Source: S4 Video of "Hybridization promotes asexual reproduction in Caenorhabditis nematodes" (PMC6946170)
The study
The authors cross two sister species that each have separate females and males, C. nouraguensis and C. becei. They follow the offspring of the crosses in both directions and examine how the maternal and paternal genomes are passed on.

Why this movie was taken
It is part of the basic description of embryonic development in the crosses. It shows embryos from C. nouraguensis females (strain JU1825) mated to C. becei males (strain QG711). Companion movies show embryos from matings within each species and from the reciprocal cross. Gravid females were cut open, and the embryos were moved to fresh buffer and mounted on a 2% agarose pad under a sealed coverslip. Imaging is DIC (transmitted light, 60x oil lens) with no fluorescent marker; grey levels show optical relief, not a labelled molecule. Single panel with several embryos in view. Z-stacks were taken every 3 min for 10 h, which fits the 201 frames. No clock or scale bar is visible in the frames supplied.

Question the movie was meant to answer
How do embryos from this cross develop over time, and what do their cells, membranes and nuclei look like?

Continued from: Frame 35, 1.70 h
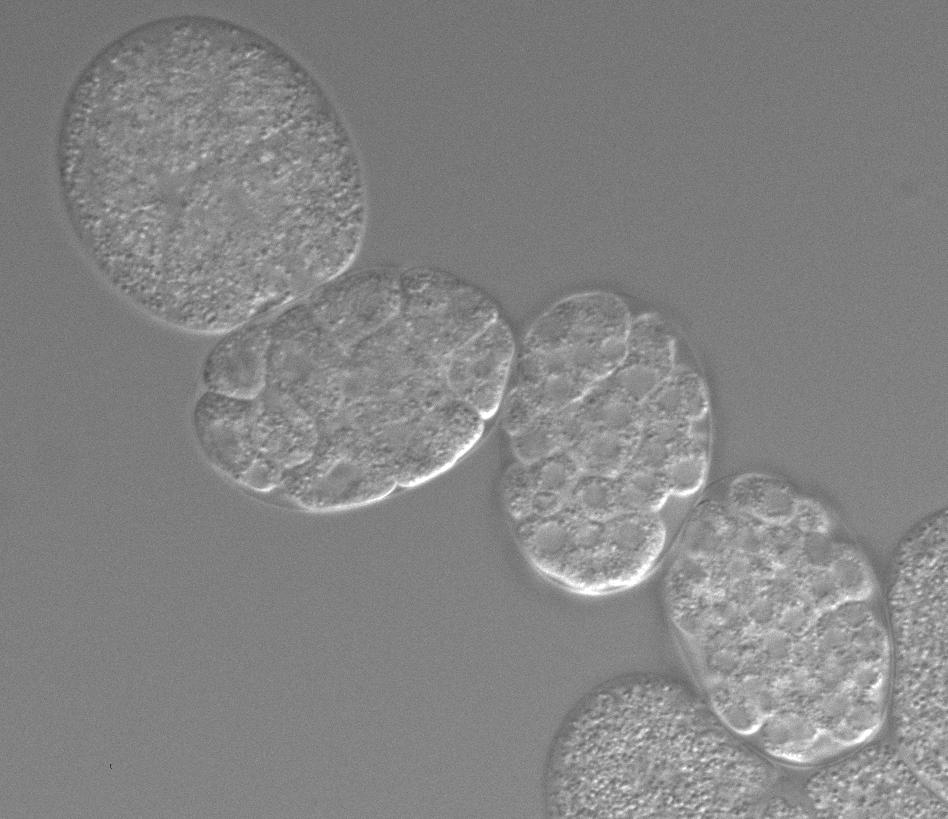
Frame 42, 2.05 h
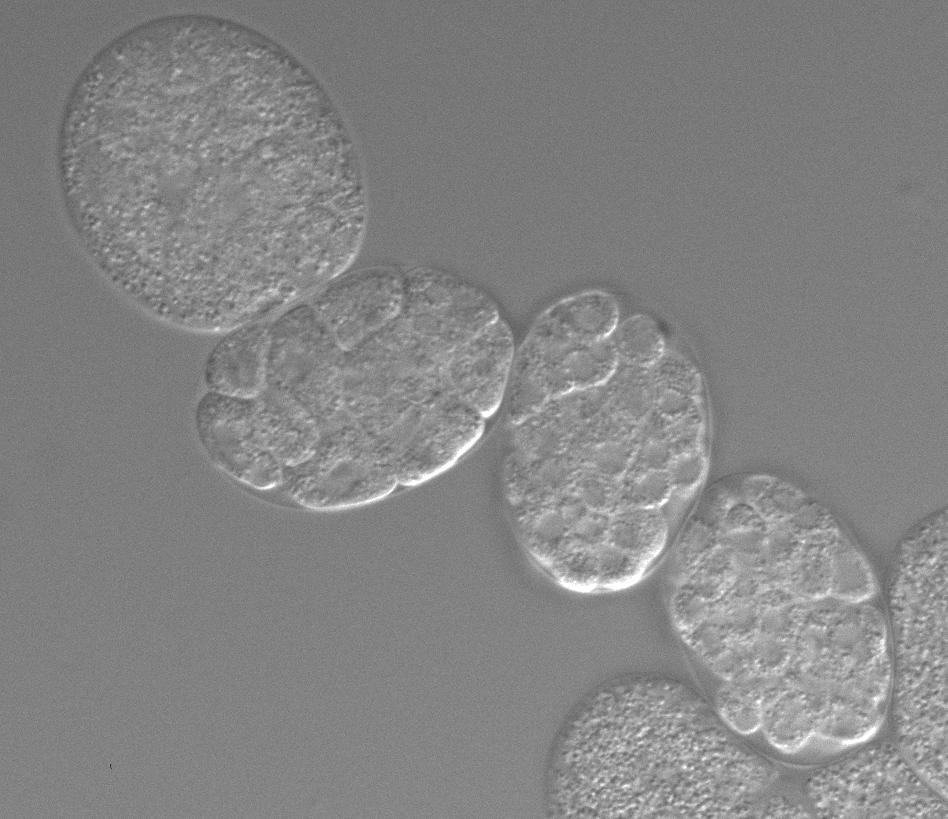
The multicellular embryos are again trading separation for contact, without net shape progress. In the lower one, the near-end cells draw back and fluid opens beneath the envelope at 1.75–1.80 h; the cells then bulge outward and largely fill it by 2.05 h. The flank cleft becomes a tight seam, bordered by an angular, yolk-poor area that could be a deformed nucleus or a granule-free bulge. Meanwhile a small cell rounds out at the far tip.

In the upper embryo, the end cluster resolves at 2.00–2.05 h into rounded units, with another rounded cell beside them. Part of this group is therefore divided by membranes, weakening my multinucleate suggestion there. A small dark body also comes into view under the envelope at that shoulder, perhaps a polar body or a shed fragment. The opposite lobe settles back, its outer cleft smoothing. Embryos from *C. nouraguensis* matings still show surface lobes and gaps at a comparable time, so this behaviour does not yet set the hybrids apart.

In the oval embryo, a flank cell beside the broad embryo gains a sharp border by 1.90 h and keeps it, although no furrow is seen. The broad embryo shows no division and no clear interface.

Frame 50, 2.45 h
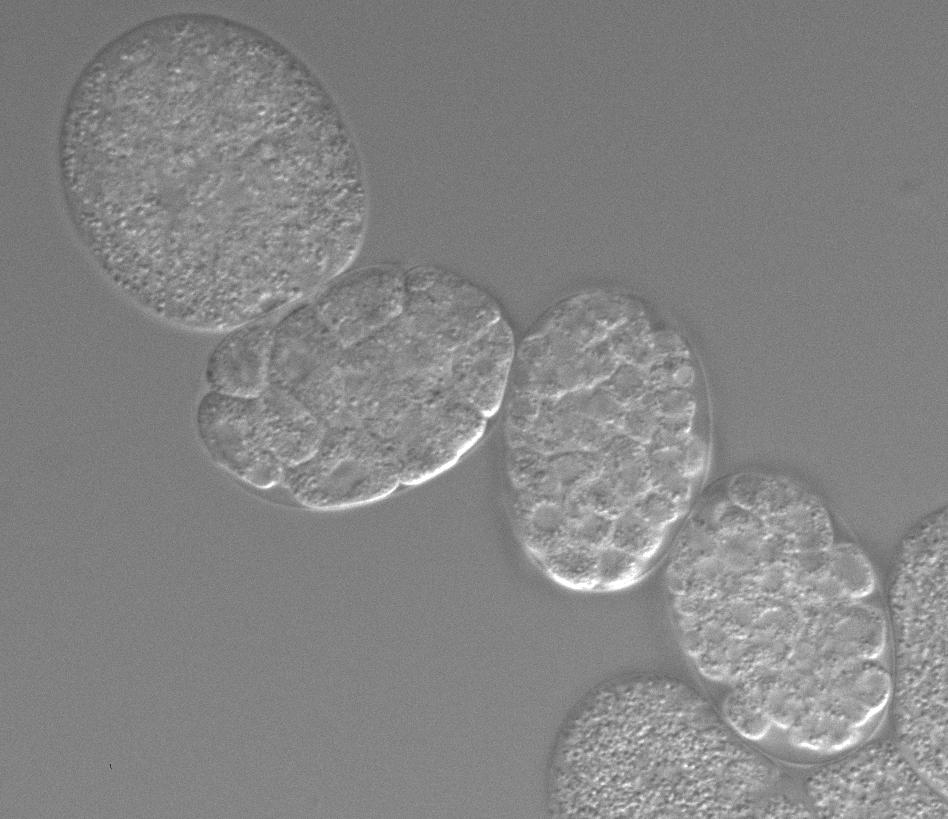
The multicellular embryos are still exchanging cell–cell contact for rounding, now mostly along their flanks. In the lower one, the angular yolk-poor area rounds up from about 2.20 h inside a bulging cell, so it was probably part of that cell's nucleus or clear cytoplasm. The seam below it opens, and by 2.45 h a row of separate lobes lines this flank, many still near clear nuclei. A near-end cell also gains a rounded border.

In the upper embryo, the small rounded cell beside the end cluster is lost from view by 2.20 h, and the last rounded end cell merges into a smooth contour by 2.40 h. Flattening or movement out of focus could explain this. Fine borders now separate many interior nuclei, further weakening my multinucleate suggestion, while the opposite flank draws away from its envelope.

The oval embryo has kept nearly the same cells and nuclei, suggesting a stalled or very slow cell cycle. The broad embryo shows no division.

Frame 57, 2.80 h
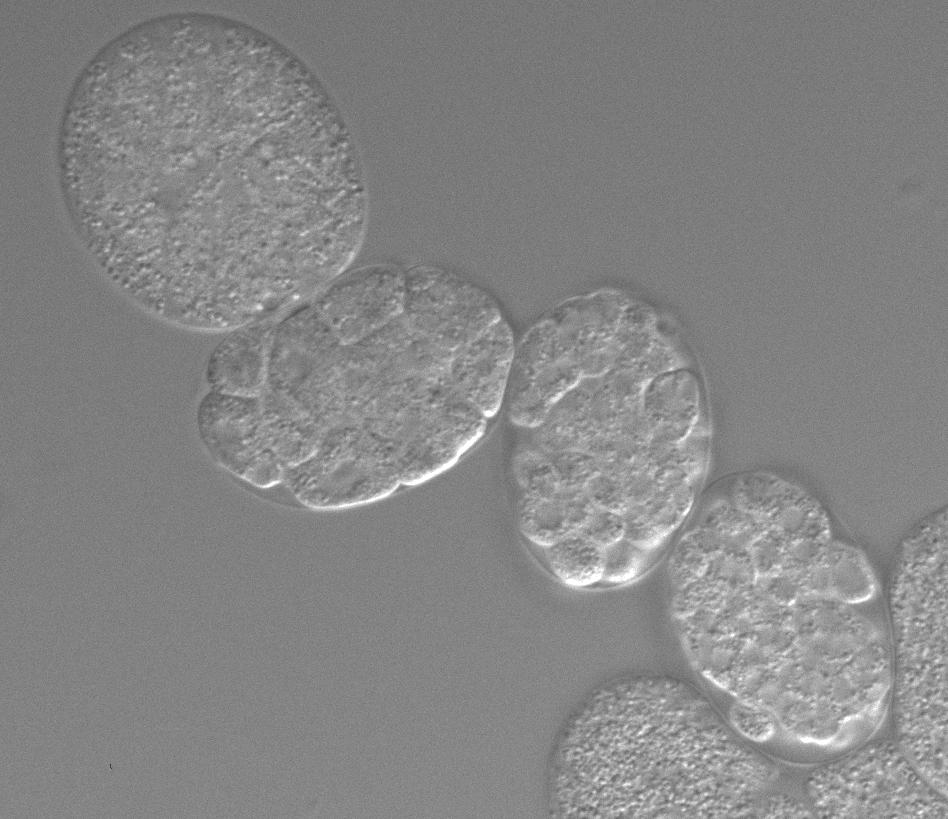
The multicellular embryos are concentrating their separation at a few sites while neighbouring cells re-pack. In the lower one, the row of flank lobes flattens progressively, and by 2.70-2.80 h most of that side is smooth. One lobe with a large clear nucleus stays out, and a seam undercuts it. At the far tip, the small granular cell rounds up and ends almost detached beside a widening fluid gap, probably because it has lost most of its adhesion.

In the upper embryo, an interior seam lengthens from about 2.70 h and opens onto one flank by 2.80 h, setting off the end group. A cell on the opposite flank gains a complete border, and tip cells round apart. Many central borders fade meanwhile; cells moving through focus could explain this as well as fusion.

The oval embryo keeps its cells and nuclei, extending its apparent stall. Any diagonal trace in the broad embryo is now no stronger than its granules, so its old partition can no longer be followed; the furrow may have regressed, or the border may have left this plane.

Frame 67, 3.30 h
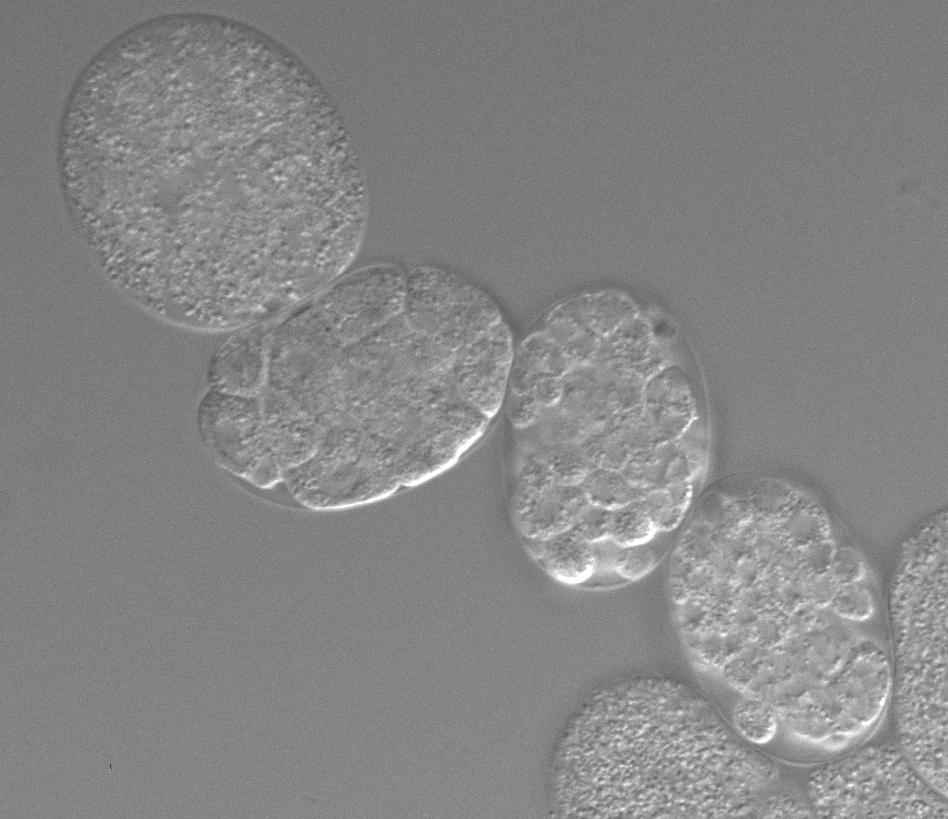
The lower multicellular embryo may have divided a surface cell. Its protruding flank lobe, with a large clear nucleus, rounds up through 3.05 h, lengthens by 3.15 h and is replaced by two smaller rounded bodies at 3.20 h, which remain at 3.30 h. Cytokinesis would fit this sequence, but no spindle is visible and a neighbour could have emerged beside it. A seam running inward there at 3.20 h is soon lost. Cells at the far end round into a bordered lobe, while the small granular cell stays nearly detached without breaking up.

In the upper embryo, the end group's cleft gapes at 2.90–2.95 h, then closes by about 3.15 h, again showing that contacts can re-form. By 3.30 h its cells look more individually rounded, and fluid separates the two tip cells. Embryos from *C. nouraguensis* matings have packed into smooth masses of small cells after the same filming time, so persistent rounding now looks abnormal, and uneven adhesion becomes a fairer guess, although starting stages differ.

The oval embryo keeps its arrangement, extending its apparent stall, though some borders fade. The broad embryo shows no interface and no division.

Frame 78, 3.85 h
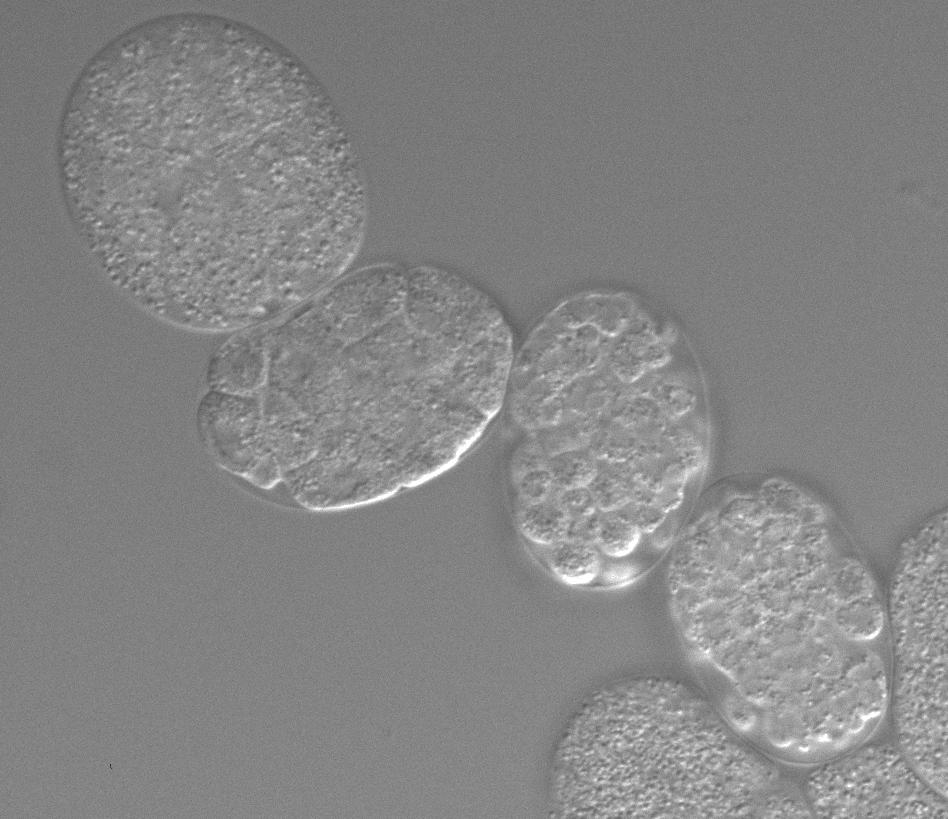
The cells of the upper multicellular embryo are still losing contact and rounding up individually. Granular, ball-like cells become distinct at its end beside the lower embryo from about 3.60 h, and by 3.85 h several stand nearly free, while fluid widens along the opposite flank. Cortical tension exceeding adhesion still fits, and the lack of ordered tissue suggests that morphogenesis has failed or not begun.

In the lower embryo, a shoulder cell rounds out by 3.50 h, then blends back by 3.85 h. The two flank bodies that suggested a division become a broader lobe with two granular parts, so separate daughters are not established. The nearly detached cell loses its granular outline after 3.50 h, leaving a small, faint body; it may be degenerating or leaving focus. The far-end margin breaks into small scallops late, possibly blebs, and many nuclei become less distinct.

The oval embryo keeps its arrangement, extending its apparent stall, and the broad embryo shows no division.

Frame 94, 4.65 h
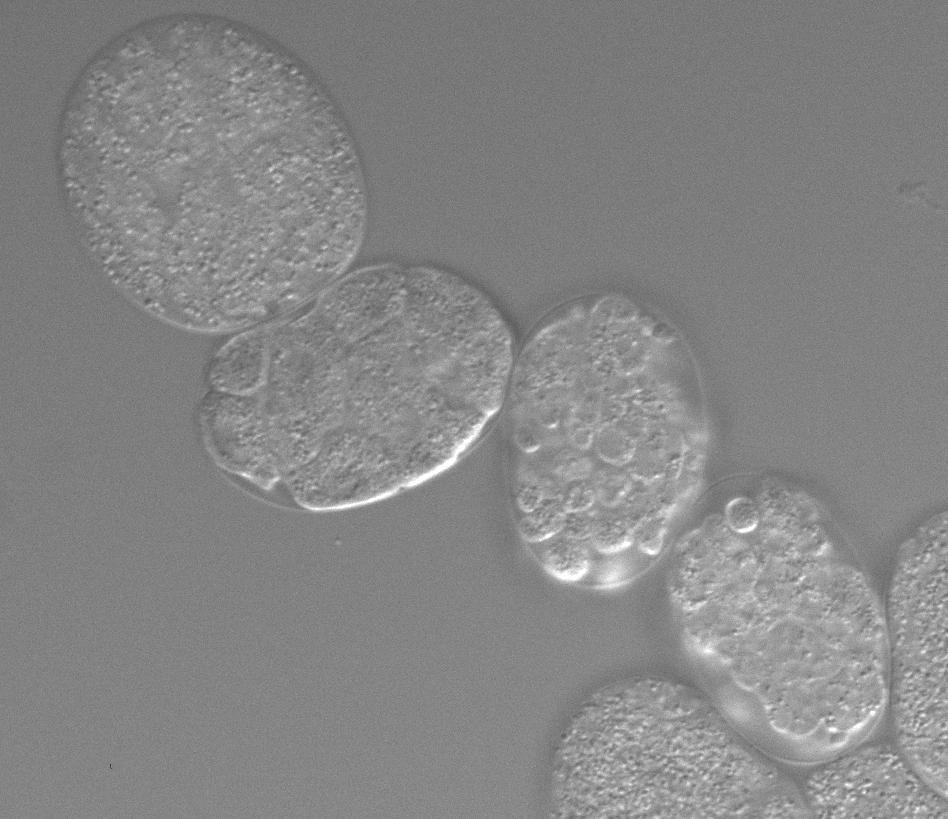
The multicellular embryos are becoming collections of loosely attached cells, and some of this now looks like degeneration. In the lower one, a smooth, granule-free sphere appears at the near end at 4.40 h and grows into a sharply outlined ball by 4.65 h. It could be a swelling bleb, in which membrane detaches from the cortex and excludes yolk, or a dying cell; refractile discs mark apoptotic corpses in *C. elegans* DIC. Part of its growth may be entry into focus. The two-part flank lobe sinks back by about 4.25 h, further weakening my earlier division suggestion, while fluid widens along the opposite flank.

In the upper embryo, rounded cells become individually outlined across the interior at 4.25–4.50 h. By 4.65 h, smooth discs of very different sizes stand among granular cells, possibly uneven nuclei, vacuoles or blebs. No ordered tissue has appeared, whereas embryos from *C. nouraguensis* matings are already folding or constricting into a body shape after 4.65 h of the same filming.

The oval embryo keeps its main cells, though one rounded end cell stands out more clearly, and the broad embryo still shows no division.

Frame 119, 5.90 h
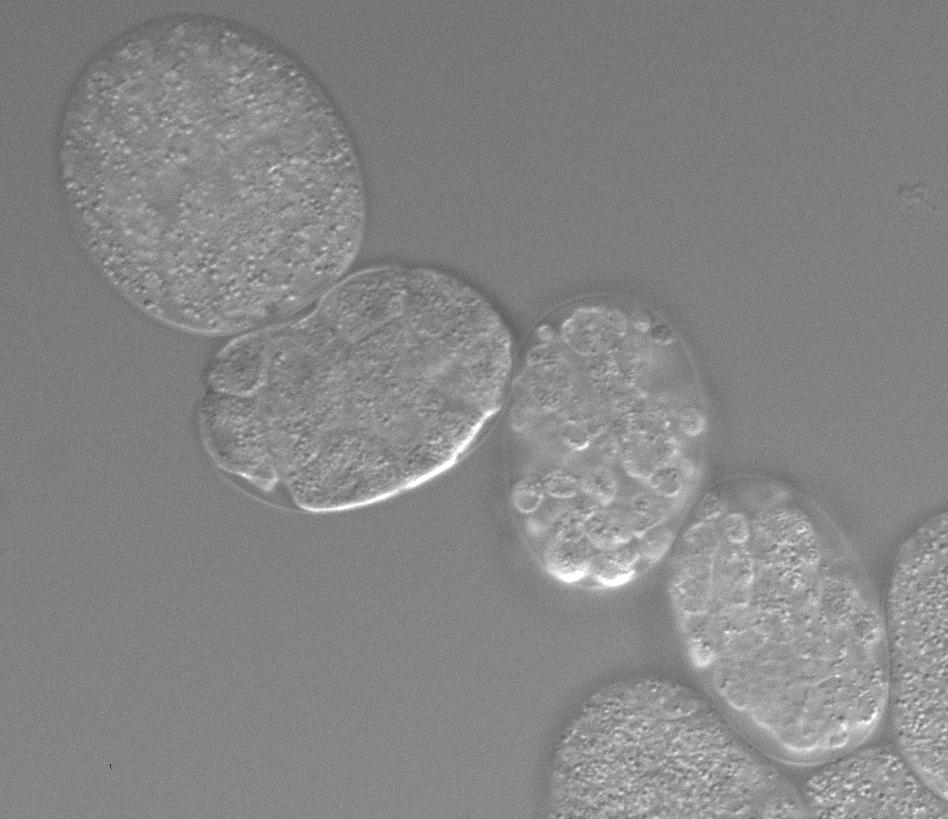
The two multicellular embryos are diverging: the lower one holds together while the upper one falls apart. In the lower embryo, cells spread into the fluid gap along one flank, which narrows gradually until that contour is nearly smooth by 5.70 h. Fluid meanwhile opens at the near end and along the opposite shoulder, so part of this is a shift of the cell mass within its envelope. Yolk-rich granules become concentrated in a lengthwise band beside paler cells, and long straight borders run alongside it at 5.70–5.90 h. This could be early sorting of cell types; in *C. elegans*, gut cells are conspicuously granular. Without markers, or any elongation, tissue identity remains a guess. A bright, refractile body stands out on the smoothing flank from about 5.2 h, possibly a dying or extruded cell. The smooth sphere is gone by 4.85 h, with a less refractile rounded body near its place, so a persistent corpse is less likely than a transient bleb or a passing focal plane.

In the upper embryo, fluid separates granular clumps and rounded bodies of very uneven size, some of which persist for over half an hour. Lost adhesion with cell fragmentation or swelling is probable.

The oval embryo's arrangement persists, consistent with arrest, and the broad embryo shows no division.

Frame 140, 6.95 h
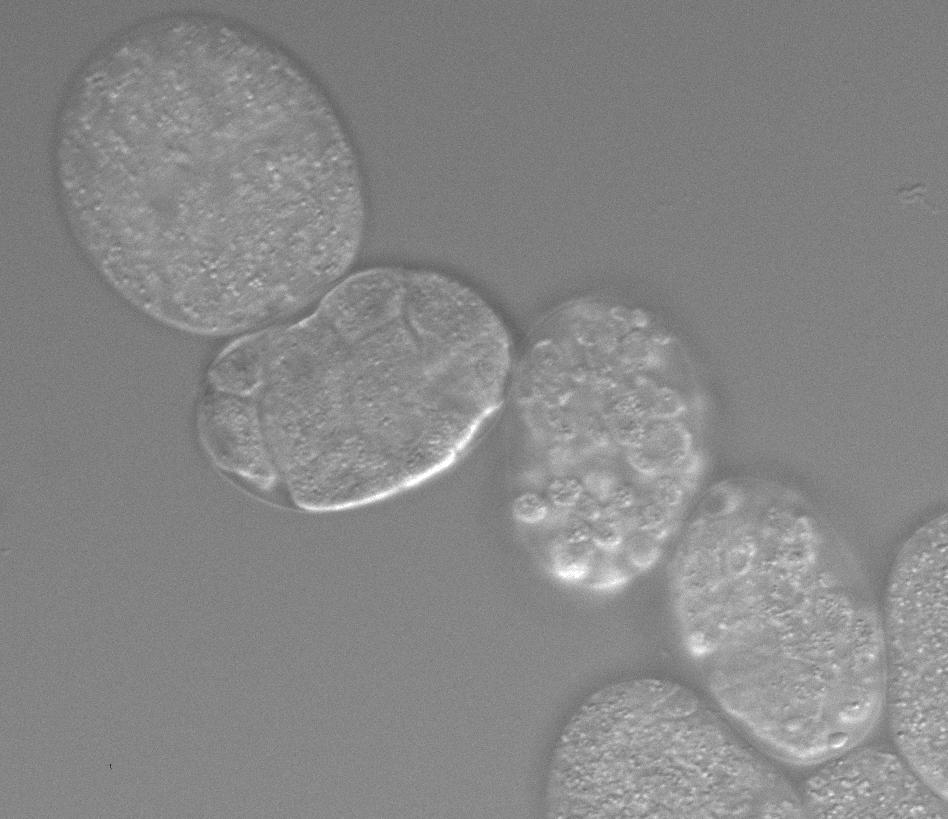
The lower multicellular embryo holds its granular band but gains no body form. Granule-rich cells stay beside a paler, smoother region, supporting some cell sorting, yet the long straight borders beside the band fade by about 6.25–6.40 h and fluid persists along one flank. It has therefore not begun elongation, which in *C. elegans* starts about 6.5 h after fertilization (PMC13072950); embryos from *C. nouraguensis* matings are already long and folded after this much filming. A hollow-looking sphere swells into view at the near end by 6.60 h and remains, possibly a vacuolated or dying cell. A small, sharp body at the far tip and the bright body on the flank also persist, more like shed cells or corpses than transient blebs.

In the upper embryo, rounded bodies and one large smooth-centred cell keep their places for most of the hour, so active repacking has largely given way to a static, disaggregated state.

The oval embryo gains a curved border beside its shoulder cell from about 6.40 h, and its end-cell boundary becomes continuous. Slow membrane remodelling or focus could explain this; no furrow or spindle indicates division. The broad embryo remains undivided in this view.

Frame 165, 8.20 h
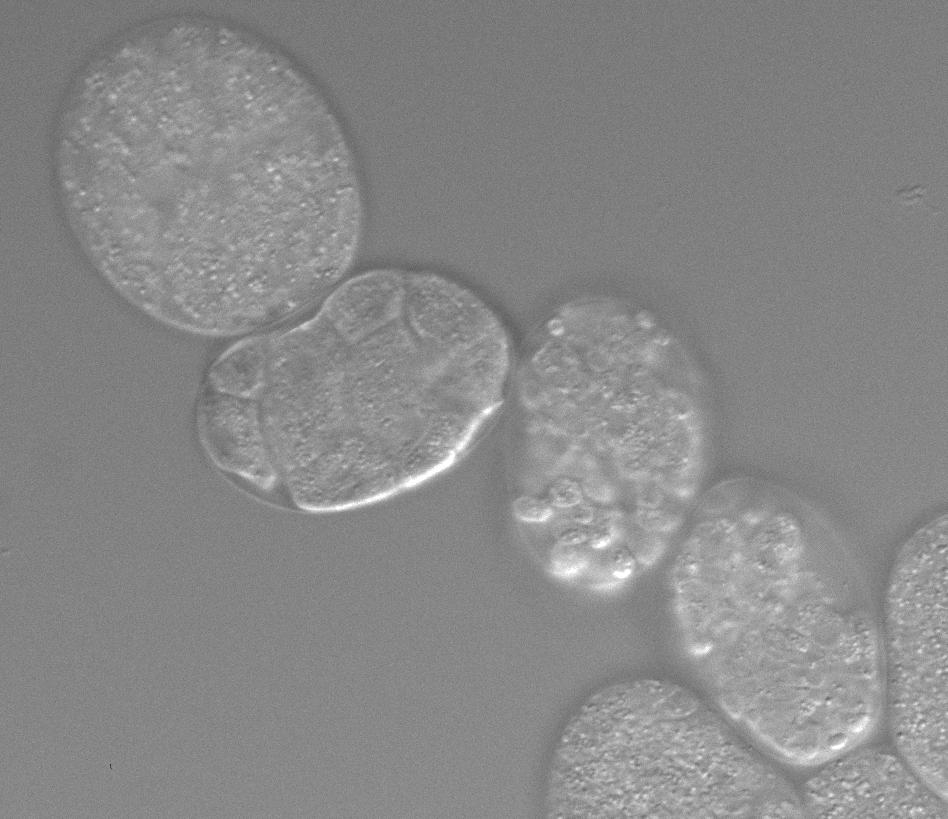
The lower multicellular embryo is losing the compact form it had gained, as its cell mass pulls away from the envelope. Fluid widens along one flank from about 7.35 h. By 8.00-8.20 h a deep notch sets off a granular near-end lobe from a broader far half, where granules now lie scattered and a clear disc, probably a nucleus, becomes visible. Failing adhesion or contraction without a sealed epidermis could cause this, and there is still no elongation. The granular band is no longer distinct, weakening my cell-sorting suggestion. The hollow sphere disappears by 7.35 h, so it was transient or left focus; the small far-tip body persists.

In the upper embryo, a small refractile sphere appears at the end near its neighbour at 7.35 h and another at the opposite end by 7.60 h. Both persist, fitting dying cells or fragments. The large smooth-centred cell becomes granular by 8.20 h, through degeneration or a focus change.

The oval embryo's cells and borders barely change, consistent with arrest, and the broad embryo shows no division.

